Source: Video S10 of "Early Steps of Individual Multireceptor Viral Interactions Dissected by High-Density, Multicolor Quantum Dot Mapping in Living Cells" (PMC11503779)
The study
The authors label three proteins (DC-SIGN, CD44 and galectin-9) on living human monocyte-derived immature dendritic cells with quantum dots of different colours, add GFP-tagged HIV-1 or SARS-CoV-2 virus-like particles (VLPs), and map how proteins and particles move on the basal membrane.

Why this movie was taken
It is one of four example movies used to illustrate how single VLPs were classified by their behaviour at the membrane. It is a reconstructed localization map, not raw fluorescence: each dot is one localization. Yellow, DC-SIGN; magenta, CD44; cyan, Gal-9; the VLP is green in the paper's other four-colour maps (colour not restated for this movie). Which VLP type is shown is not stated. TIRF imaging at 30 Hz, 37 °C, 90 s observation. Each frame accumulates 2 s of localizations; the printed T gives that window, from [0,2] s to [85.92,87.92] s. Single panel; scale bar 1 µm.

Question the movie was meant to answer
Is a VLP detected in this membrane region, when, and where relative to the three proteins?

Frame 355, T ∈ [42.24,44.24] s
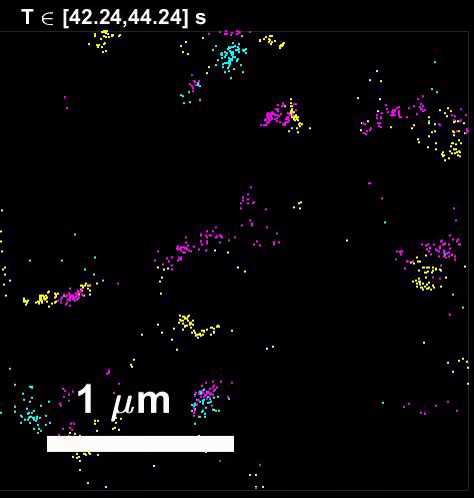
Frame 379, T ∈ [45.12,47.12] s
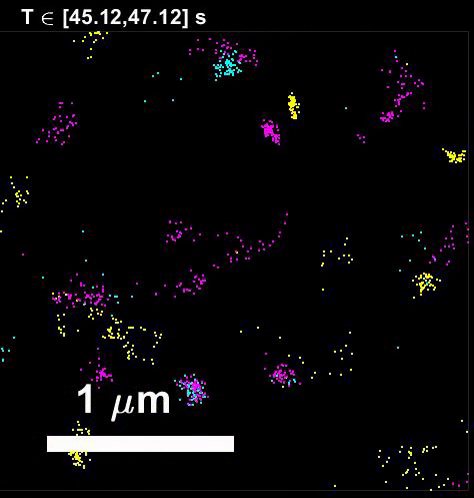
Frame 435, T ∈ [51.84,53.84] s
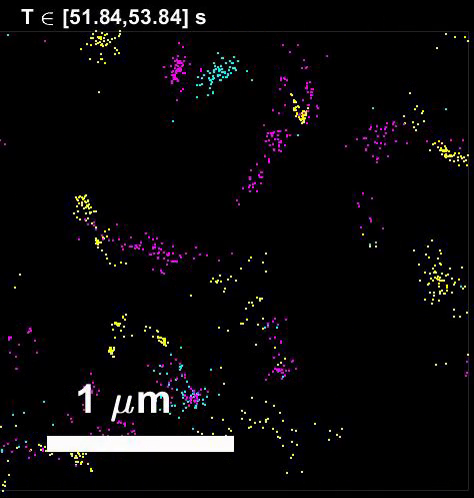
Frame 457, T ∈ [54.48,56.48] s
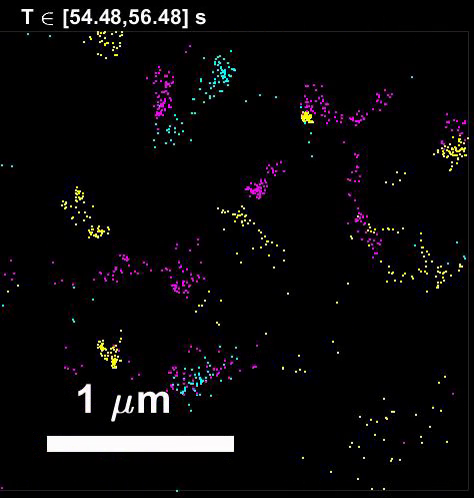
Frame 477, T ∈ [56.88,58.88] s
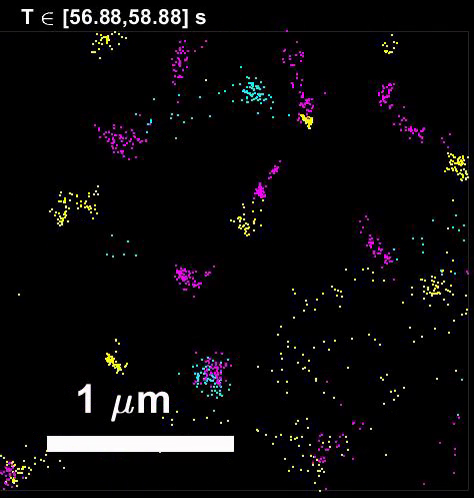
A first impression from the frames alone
A CD44/galectin-9 spot deforms, regathers and hops as one body for about 40 s without a visible virus. Seen: CD44 and galectin-9 repeatedly spread, stretch along the same axis and regather together, then both reappear 0.2-0.3 µm away by [82.32,84.32] s. The earlier measurement gave a half-second position correlation of about 0.65, with no such correlation to the central CD44 or the tight DC-SIGN. Known: galectin-9 can crosslink glycoproteins, and CD44 is a candidate partner on dendritic cells. Inference: this may be a mobile galectin-9/CD44 nanocluster rather than a fence fixed in the cortex, since a fixed fence should not carry both proteins through a hop. The two proteins sometimes sit about 0.1 µm apart and a CD44 trail leaves, so the coupling is probably loose. A probe-made complex (cross-reactive labels or aggregated dots) is the main rival.

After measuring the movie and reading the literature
CD44 and galectin-9 wander together, loosely tied
In one event in one patch of a living dendritic cell with no visible virus, a labelled CD44 signal and a labelled galectin-9 signal wandered together for about 42 seconds, yet the gap between them kept changing by up to roughly 0.2 µm, so they do not behave like one solid body; what holds them together is untested.

This is one event, picked by eye, and its cause cannot be tested here: there is no lactose, label swap or 33 ms data. The first reader saw a mixed CD44/galectin-9 spot that forms near 43 s, deforms, regathers and shifts as one body. I recovered only the new localizations in each 0.24 s step, which removes the two-second window overlap.

The shared motion is seen. Tracked separately, the colours have position correlations of 0.65 and 0.85. Over about two seconds displacements correlate at about 0.7; the shift null in the binned test has SD 0.2 and maximum 0.32. The result holds without the final shift and in 4 of 4 sub-intervals, and 0 of 11 other CD44 tracks share it. Against this, another linker gives 0.58, barely above the 95th percentile of far pairs, and at 0.24 s the correlation is not clear of its nulls.

'One body' is too strong. The mean offset goes from -86 nm at 60 s to +101 nm at 66 s and -51 nm at 79 s. CD44 may have been exchanged between the first two values, but the offset also drifts within 3 of 3 uninterrupted CD44 runs. A second CD44 in the tracking radius could contribute. Crosstalk is a few per cent and counts are uncorrelated. Counts fit about one detected dot per colour, so a many-molecule cluster is not shown. The 'hop' is a 0.33 µm glide over about four seconds.

I favour a small mobile domain or loose assembly holding both proteins (about 50%). A flexible galectin-crosslinked complex and a moving cortical corral remain; only a fixed fence is excluded. Gal-9 here is added recombinant protein on a dot, so probe-induced linking remains possible.

Co-moving close CD44/galectin-9 pairs occur in 2 of 3 independent other movies; 8 of 32 testable seeds hit, against 0 of 33 with DC-SIGN. That contrast is not specific, because the other linker does find co-moving DC-SIGN pairs in si_008. A virus-free repeat is not established.

The source paper claims coordinated diffusion and suggests galectin-9 links to actin-tethered CD44, but Figs 1-5, S1, S3 and S5 do not show this pair. Galectin-9 association with CD44 in dendritic cells and CD44v co-diffusion with another partner are published. What is left as new is one instance of an expected behaviour. The VLP course fits the caption of Video S9.

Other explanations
1. A specific but flexible CD44/Gal-9 complex, Gal-9 crosslinking glycoproteins (about 25%). For: Gal-9 is bivalent and known to associate with CD44. Against: a direct complex should keep its dots within tens of nm, while offsets change by about 180 nm, unless CD44 exchanges or several molecules are linked.
2. Shared corral or passive carriage by moving cortex, no mutual binding (about 17%; hard to separate from the best explanation). For: the paper invokes cortical actin. Against: nearest other CD44 tracks (511, 573 nm) do not co-move (r -0.08, -0.15), so flow must be local. Only a fixed fence is excluded, not a moving one.
3. Probe-made complex: multiply biotinylated reagent bridging two streptavidin dots, or aggregates (about 7%). For: 20x biotin excess, all dots carry streptavidin; in si_008 close pairs keep steadier offsets (SD about 20-40 nm). Against: free-biotin blocking and titration; drifting separation here in 3 of 3 runs. Probe-driven linking of receptors, as opposed to dot-dot aggregation, is untested.
4. Spectral crosstalk (below 1%). QD605 into 705 about 4%, reverse about 1%; counts uncorrelated (r 0.02) and offset changes sign.
5. Whole-field drift: not the cause in the main movie; some common drift is present in si_008.
6. Chance crossing: unlikely over 42 s given the shift nulls, though the event was selected.

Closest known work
NEAREST OPENED: PMC11503779 (source): same proteins, cells, dots; coordinated motion claimed and one three-protein virus event shown. Left as new: one virus-free two-protein event with a displacement cross-correlation and a drifting separation.
PMC12456409 (opened in passages): galectin-9 co-precipitates with CD44 in monocyte-derived dendritic cells; its loss enlarges CD44 clusters in fixed-cell dSTORM; authors suggest anchoring of CD44 in nanodomains. No live two-colour co-motion in the passages read.
PMC6696983 (opened in passages): dual-colour tracking at 30 ms shows GRP78 and CD44v co-diffusing and co-confined in nanodomains of 65-74 nm radius. Same kind, different partner, cell and labels.
PMC7548125, PMC3661486 (search openings only): CD44-spectrin picket fence; multicolour dot tracking of close receptors.
Ref 15 of the source (DC-SIGN, Gal-9, CD44 in dendritic cells) did not come up in the searches and was not opened, so prior two-colour data there cannot be ruled out.

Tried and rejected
A 0.24 s nearest-neighbour linker broke tracks too often to compare pairs; replaced by 0.96 s bins and a seeded tracker. The seeded tracker gave no DC-SIGN hit in 33 seeds but also missed close DC-SIGN pairs that a check found, so it is not used to claim specificity. Crosstalk, whole-field drift, and rigid dot pair or fixed registration offset were tested and made unlikely. Lactose, monovalent-probe, label-swap and 33 ms tests cannot be run. Literature search covered open PMC titles and abstracts only.

